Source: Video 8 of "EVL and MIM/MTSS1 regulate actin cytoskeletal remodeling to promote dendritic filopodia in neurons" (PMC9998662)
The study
The authors use cultured mouse cortical neurons to ask how EVL, an Ena/VASP actin-elongation protein, and MIM/MTSS1, an I-BAR membrane-bending protein, relate to dendritic filopodia, thin actin-rich protrusions from dendrites.

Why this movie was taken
It is an optogenetic test. Live neurons at day 11 in vitro (wild-type per the caption; a related figure legend says EVL knockout, so genotype is unsure) express EVL-iLID and MIM-iRFP670. Under 488 nm light, EVL-iLID is designed to bind a plasma-membrane anchor (CAAX-iLID, left column) or a mitochondrial anchor (MITO-iLID, right column), reversibly. Each column shows a dendrite segment. Row 1: EVL-iLID (cyan), MIM (red) and brightfield; row 2: EVL and MIM only; rows 3 and 4: EVL and MIM alone, rainbow intensity scale (red highest, purple lowest). About 5 min each before, during and after light; a blue circle in row 2 marks stimulation. 5 s interval, clock 0 to 835 s; scale bar 10 µm.

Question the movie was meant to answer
Does moving EVL with light change its distribution, that of MIM, or the number and behaviour of dendritic protrusions, and what happens when the light is withdrawn?

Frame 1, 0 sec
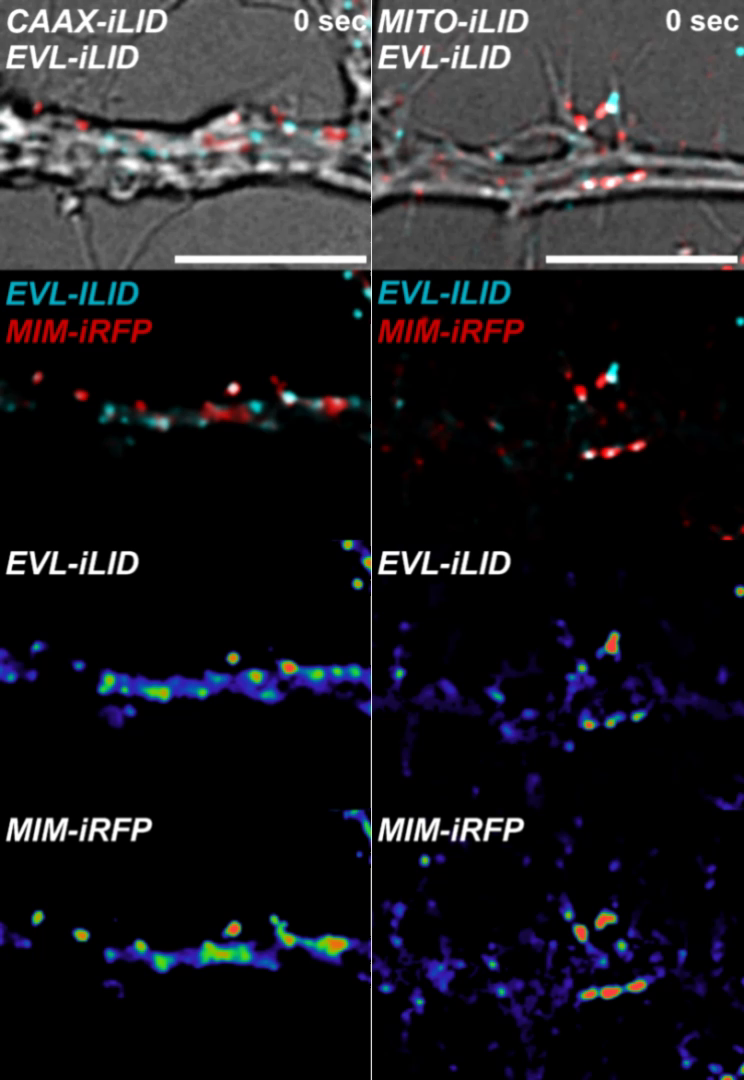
Developing dendrites push out filopodia, thin actin-bundled protrusions thought to search for axons and, in some cases, mature into spines. In other work, MIM's I-BAR domain binds PIP2-rich membrane and bends it outward [PMC8716821], while EVL, working as a tetramer, holds actin barbed ends, shields them from capping and speeds their elongation. A protrusion could therefore start where MIM marks membrane and EVL supplies filament growth. The experiment will ask whether location matters, using light to pull EVL either to the plasma membrane or onto mitochondria, away from the sites where filopodia start.

No stimulation is marked yet, so this is the baseline. In the dendrite carrying the membrane anchor, EVL runs through the shaft with scattered foci, while MIM forms patches and puncta, several at the dendrite's edge; only some coincide with EVL. A few thin processes leave the shaft. The dendrite carrying the mitochondrial anchor already has several fine protrusions. MIM clusters sit near their bases and partway along them, and an EVL-rich spot about 2.4 µm from the shaft overlaps the outer cluster and extends beyond it. Three spots along the shaft contain both proteins. These could be membrane-associated complexes, organelles or overexpression clusters; without a mitochondrial marker, residual dark binding to the anchor cannot be excluded. One frame cannot show whether any protrusion is growing.

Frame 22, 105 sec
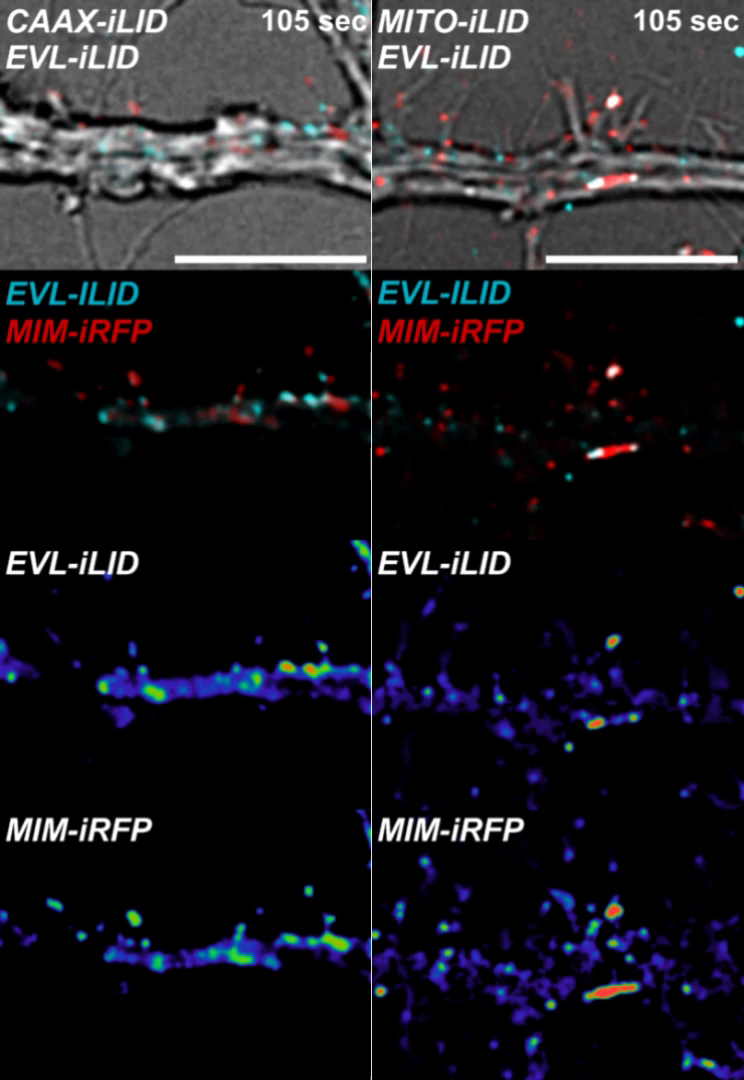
Before any stimulation is marked, both dendrites already remodel their EVL and MIM clusters within seconds, so turnover here is not a light response. In the dendrite with the membrane anchor, MIM extends outward from a paired focus at the margin at 5–10 s; by 15 s both proteins fill a finger about 2 µm long, and by 20 s only a separate spot stands beyond the edge. A shorter finger nearby carries EVL at its tip and MIM behind it at 40 s. Filopodium-like outgrowths containing both proteins therefore need no light, though drifting vesicles or movement out of focus could look similar. The shaft keeps its EVL and MIM pools, and MIM-rich puncta now lie elsewhere along the margin.

In the other dendrite, the bright MIM clusters among the protrusions form a short chain, break into weaker puncta, then give way to one compact spot shared with EVL. The fan of protrusions persists but changes shape, suggesting active filopodia. By contrast, the three shaft spots stay in place and often merge into a bar about 2.5 µm long, while their EVL signal rises and falls. That stability makes an organelle or a stable aggregate more likely than a filopodial initiation site.

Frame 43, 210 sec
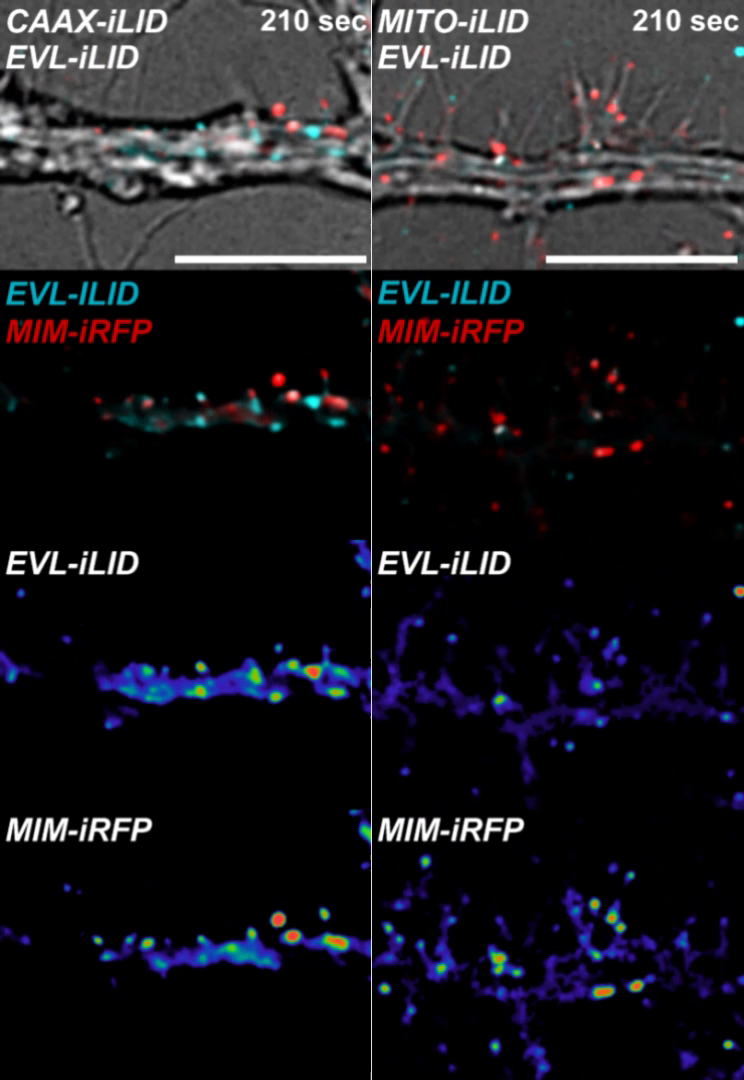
Both dendrites are still unstimulated, and EVL and MIM keep meeting and parting on their own. In the dendrite with the mitochondrial anchor, an EVL-rich spot appears at the shaft edge beside the protrusion fan, with weaker MIM nearby. Within about 40 s both proteins concentrate there; the cluster then spreads into a chain, brightens again and fades, leaving MIM stronger than EVL. This would fit repeated assembly of a membrane-actin complex, although no filopodium can be clearly traced from it. Fine processes along this side show more clearly now, but focus may contribute.

The shaft bar loses most of its EVL while MIM persists as two separate spots. MIM therefore does not need matching EVL levels to stay there, and a fixed aggregate of both proteins now looks less likely than my earlier note suggested.

In the dendrite with the membrane anchor, the shaft pools persist, while a bright MIM focus with little EVL sits just outside the margin, near foci containing both. MIM enrichment alone evidently does not guarantee EVL recruitment.

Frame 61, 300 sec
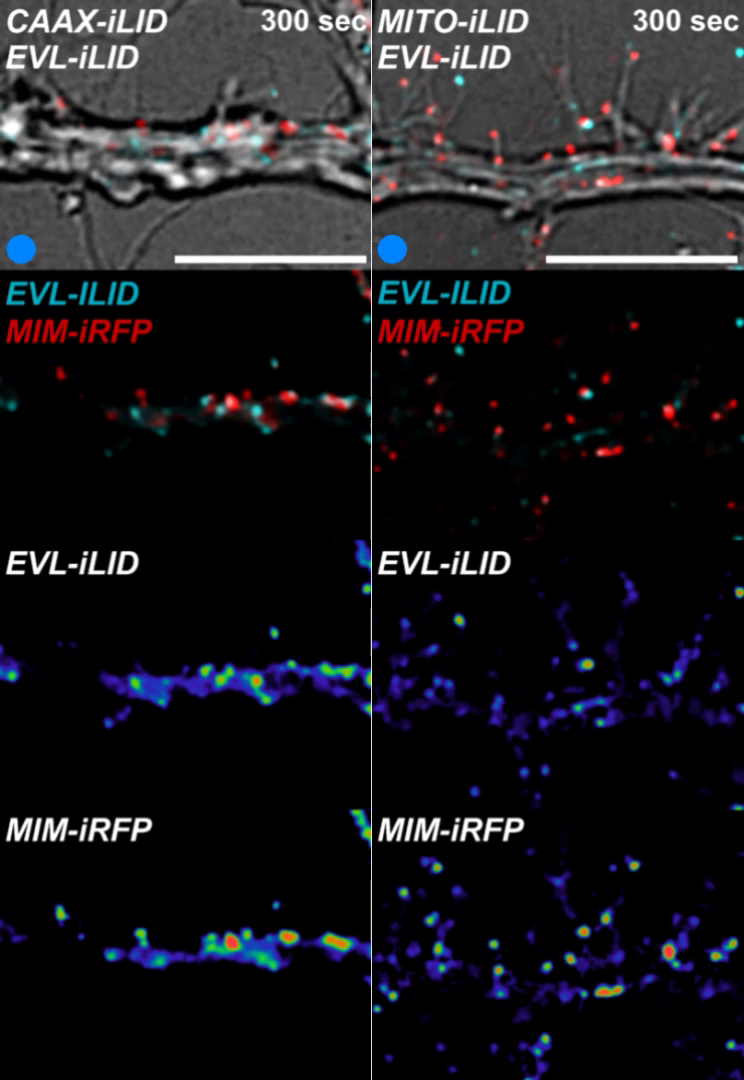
The light has just been marked on, so nearly all of this interval is still baseline. In the dendrite with the mitochondrial anchor, EVL returned to the MIM bar in the shaft and stayed strongly enriched from about 225 to 260 s, then mostly left again while MIM stayed. The loss I described earlier was therefore temporary, and MIM seems to mark a persistent site that EVL visits. A short EVL streak now lies along the shaft beside this bar, with little MIM. It could be the first EVL caught on a mitochondrion, but one frame without a mitochondrial marker cannot distinguish that from normal turnover, and fainter shaft haze in both channels suggests a focus change.

Protrusions also remodel: a bright MIM cluster sits at the base of a splayed group, with EVL extending outward from it. In the membrane-anchor dendrite, EVL and MIM concentrated strongly together at a bulge of the margin around 255–275 s. From about 280 s two or three processes rise from the same bulge, reaching roughly 2 µm by 295 s, but they carry little of either protein. The pair might prepare such a site, yet visible outgrowth does not require the shaft of the process to be rich in them. EVL has not yet shifted obviously to the membrane.

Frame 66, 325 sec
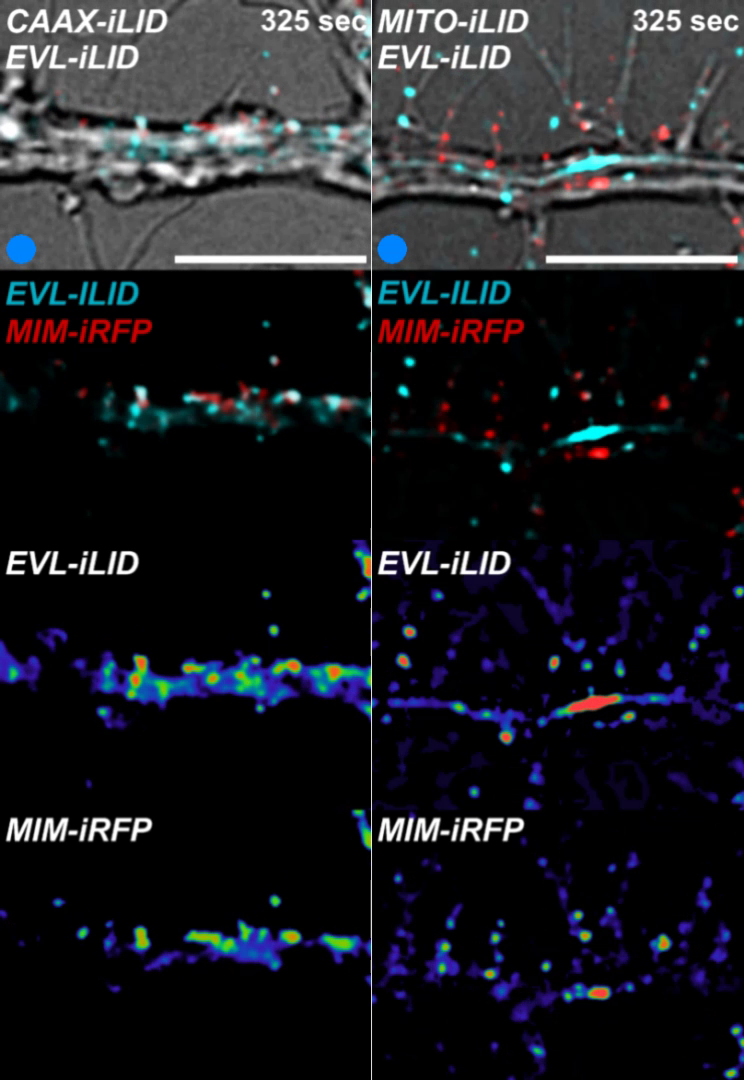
In the dendrite with the mitochondrial anchor, light now appears to be pulling EVL onto mitochondria. The short streak I was unsure about brightens strongly within 10 s and becomes a dense rod about 3 µm long, with fainter EVL continuing along the shaft on both sides. That elongated shape and steady build-up, unlike the earlier flicker, fit capture on a mitochondrion; in other cells iLID recruits its partner with a half-time near 5 s [PMC10393062]. A second EVL-rich body forms where a process leaves the shaft, then shrinks.

MIM does not follow: its bar stays beside the rod as a separate structure, so captured EVL does not bring much MIM with it. EVL foci remain near the protrusions, which persist, and a splayed group lengthens, so the local supply is not yet exhausted.

In the membrane-anchor dendrite, EVL rises across the shaft and in foci at the margin, several overlapping MIM, while MIM's strongest patches weaken. This probably reflects membrane recruitment, but membrane above and below the shaft cannot be separated from cytoplasm here. The process that was already rising from the bulge before the light reaches about 3 µm by 310 s, with EVL visible only as a spot at its tip, then tilts toward the shaft. Its growth began too early to credit to recruitment.

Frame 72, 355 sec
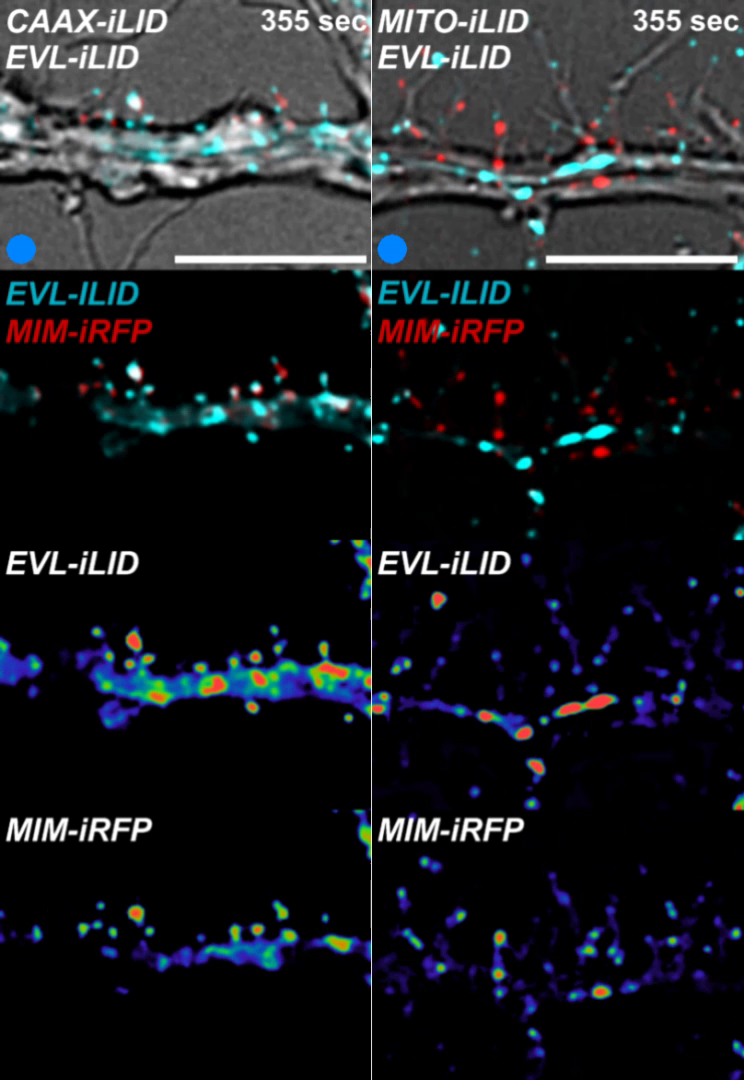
In the dendrite with the membrane anchor, recruited EVL now appears to be feeding outgrowth at the margin. Within about 20 s, several foci become short finger-like extensions reaching roughly 1–1.5 µm from the shaft, and many contain both EVL and MIM. One extension then leaves a bright spot of both proteins beyond the edge, with a weaker focus nearer the shaft. This fits EVL elongating filaments where MIM can bend or stabilise the membrane, although baseline foci also came and went, so lasting filopodia are not yet established. EVL also strengthens in the shaft while MIM there stays patchy, so the pairing is clearest at the edge.

In the other dendrite, EVL capture spreads. The rod resolves into two linked bodies, and more EVL-rich bodies build along the shaft, at the junction and inside the departing process, as expected for separate mitochondria. MIM stays largely apart. EVL puncta near the protrusion fan look weaker, perhaps from depletion, but MIM puncta and existing protrusions persist; losing free EVL need not collapse established filopodia within a minute.

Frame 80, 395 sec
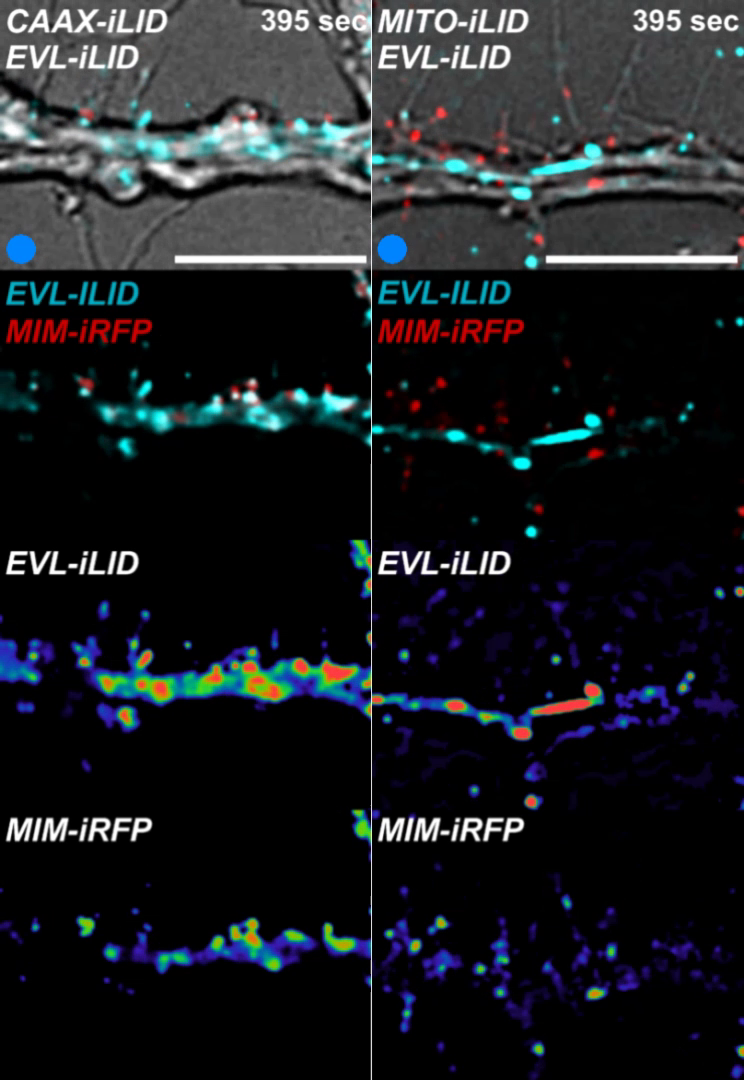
In the dendrite with the membrane anchor, recruited EVL appears to support outgrowth that comes and goes. At the site that shed the bright spot, a paired EVL and MIM spot moves out from about 2 µm at 365 s to about 4 µm by 390 s, then is lost by 395 s. That speed, roughly 4–5 µm per minute, would fit a filopodial tip carrying both proteins. Behind it an EVL-rich finger repeatedly links to the shaft, breaks into puncta and re-forms. Several of the earlier short fingers recede, and MIM-rich foci with some EVL gather at the margin near mid-segment. This would fit cycles of barbed-end elongation and retraction more than stable filopodia.

In the other dendrite, EVL keeps accumulating: the two linked bodies rejoin as one rod that reaches the junction body, and a beaded EVL track fills in along the shaft, probably marking more mitochondria. In the departing process, a proximal body fades as a distal one brightens, through either transport or redistribution. MIM overlaps the rod's end only briefly. Long protrusions still stand at 375–390 s but look thinner and fainter by 395 s, and EVL and MIM puncta along them weaken. The shaft stays equally sharp, so this may be the start of protrusion loss rather than focus alone.

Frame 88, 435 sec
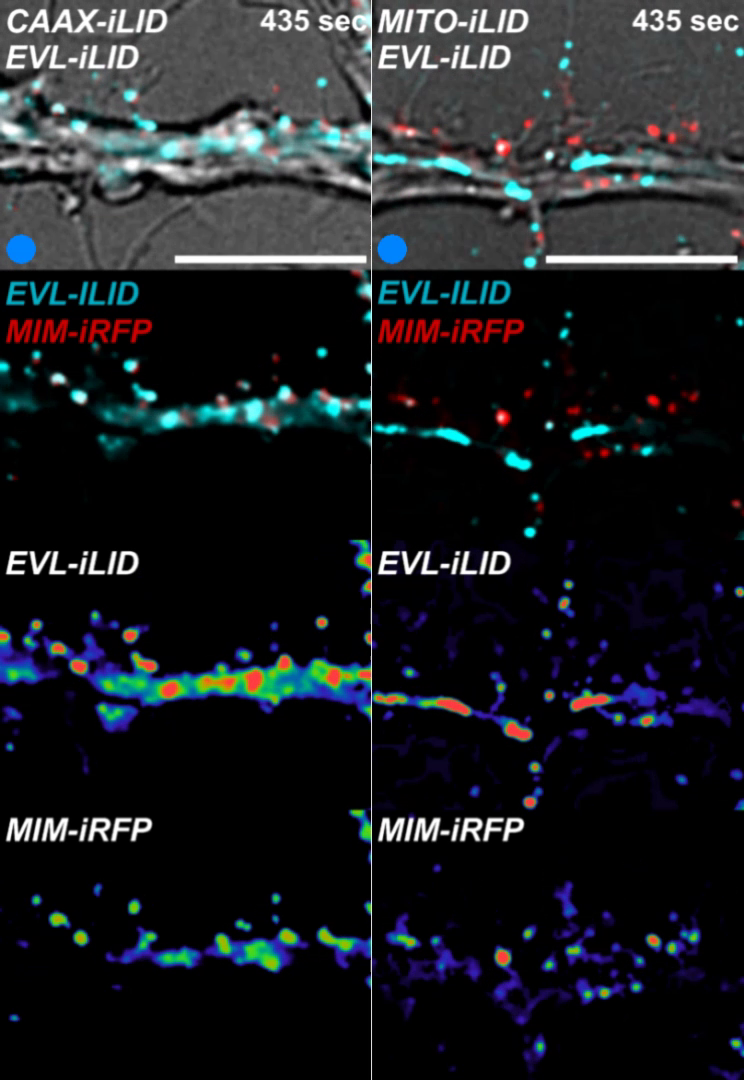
In the dendrite with the membrane anchor, EVL and MIM now occupy the same outlying sites more consistently. The unstable finger thickens with MIM near its end, forks, then gives way to a thin EVL line and separate puncta. By 435 s several foci lie up to about 2 µm beyond the shaft, many containing both proteins. Mid-segment, a strong MIM cluster at the margin weakens as paired puncta appear farther out. They may be filopodial tips or swellings whose thin shanks are too dim to see, though vesicles remain possible; outgrowth is still dynamic.

In the other dendrite, EVL stays captured but the bodies change shape: the rod shortens to about 2 µm and separates from the junction body, while the beaded track condenses into elongated pieces, as expected of mobile mitochondria. The neighbouring MIM bar breaks into puncta. The protrusions are meanwhile shortening: before and just after light-on about seven reached 3 µm from the shaft, but only two or three do now, while short ones remain and MIM foci cluster near the margin. EVL among them has fallen to about half its earlier level, though a few puncta still follow one thin process. Loss of polymerisation support could explain the shortening, although ordinary retraction or tilting out of focus is not excluded in one dendrite.

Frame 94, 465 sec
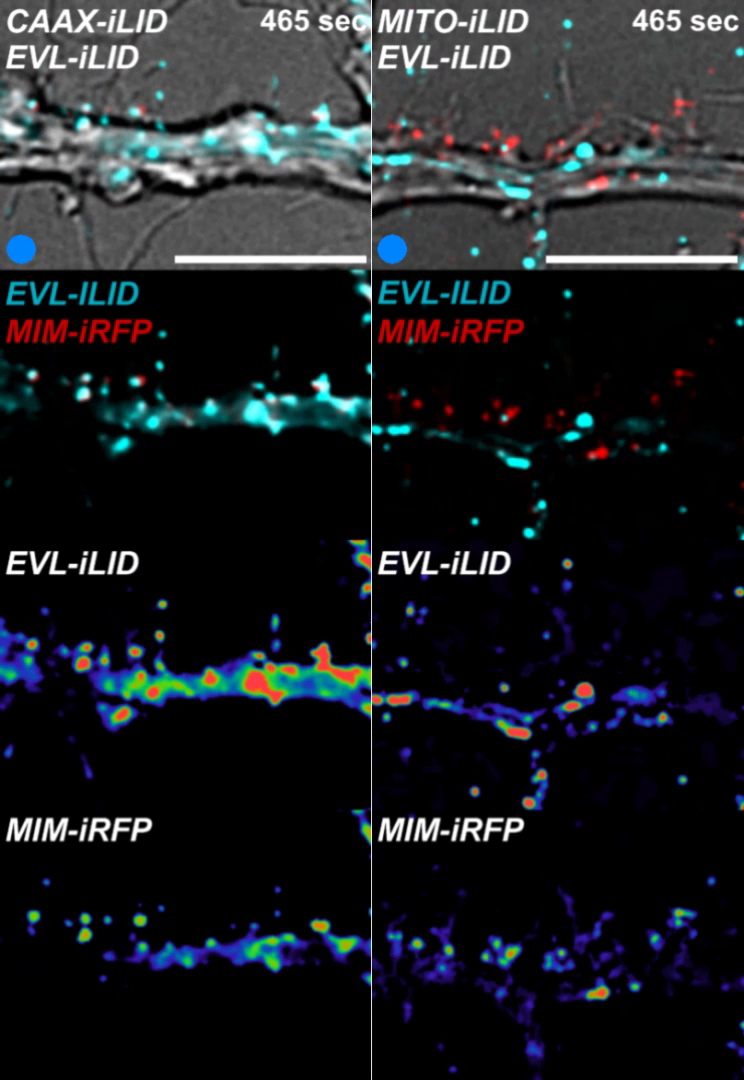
In the dendrite with the membrane anchor, EVL now marks longer, thinner processes than the short fingers at the margin. By 445 s, beaded EVL lines rise from the margin, and by 450 s one is topped by a spot about 5 µm out. A thin process is already visible in brightfield there at 440 s, so EVL probably loaded an existing protrusion rather than building 5 µm in seconds. By 460 s the line has broken into puncta and its outermost spot lies about 3 µm out, as expected of retraction or of EVL sliding back along the process. A second thin process persists about 25 s. MIM is sparse along both, but concentrates with EVL in a short, broad extension from the margin, suggesting MIM acts mainly near the base.

In the other dendrite, the captured rod folds into a loop, then becomes a round body beside a short piece, as a mitochondrion might. The beaded track dims, perhaps through movement out of focus. MIM regathers strongly beside the rod without joining it. The protrusions that remain are mostly short, and the long central ones are reduced to faint lines. Short protrusions and MIM foci thus persist with little EVL, whereas long ones do not.

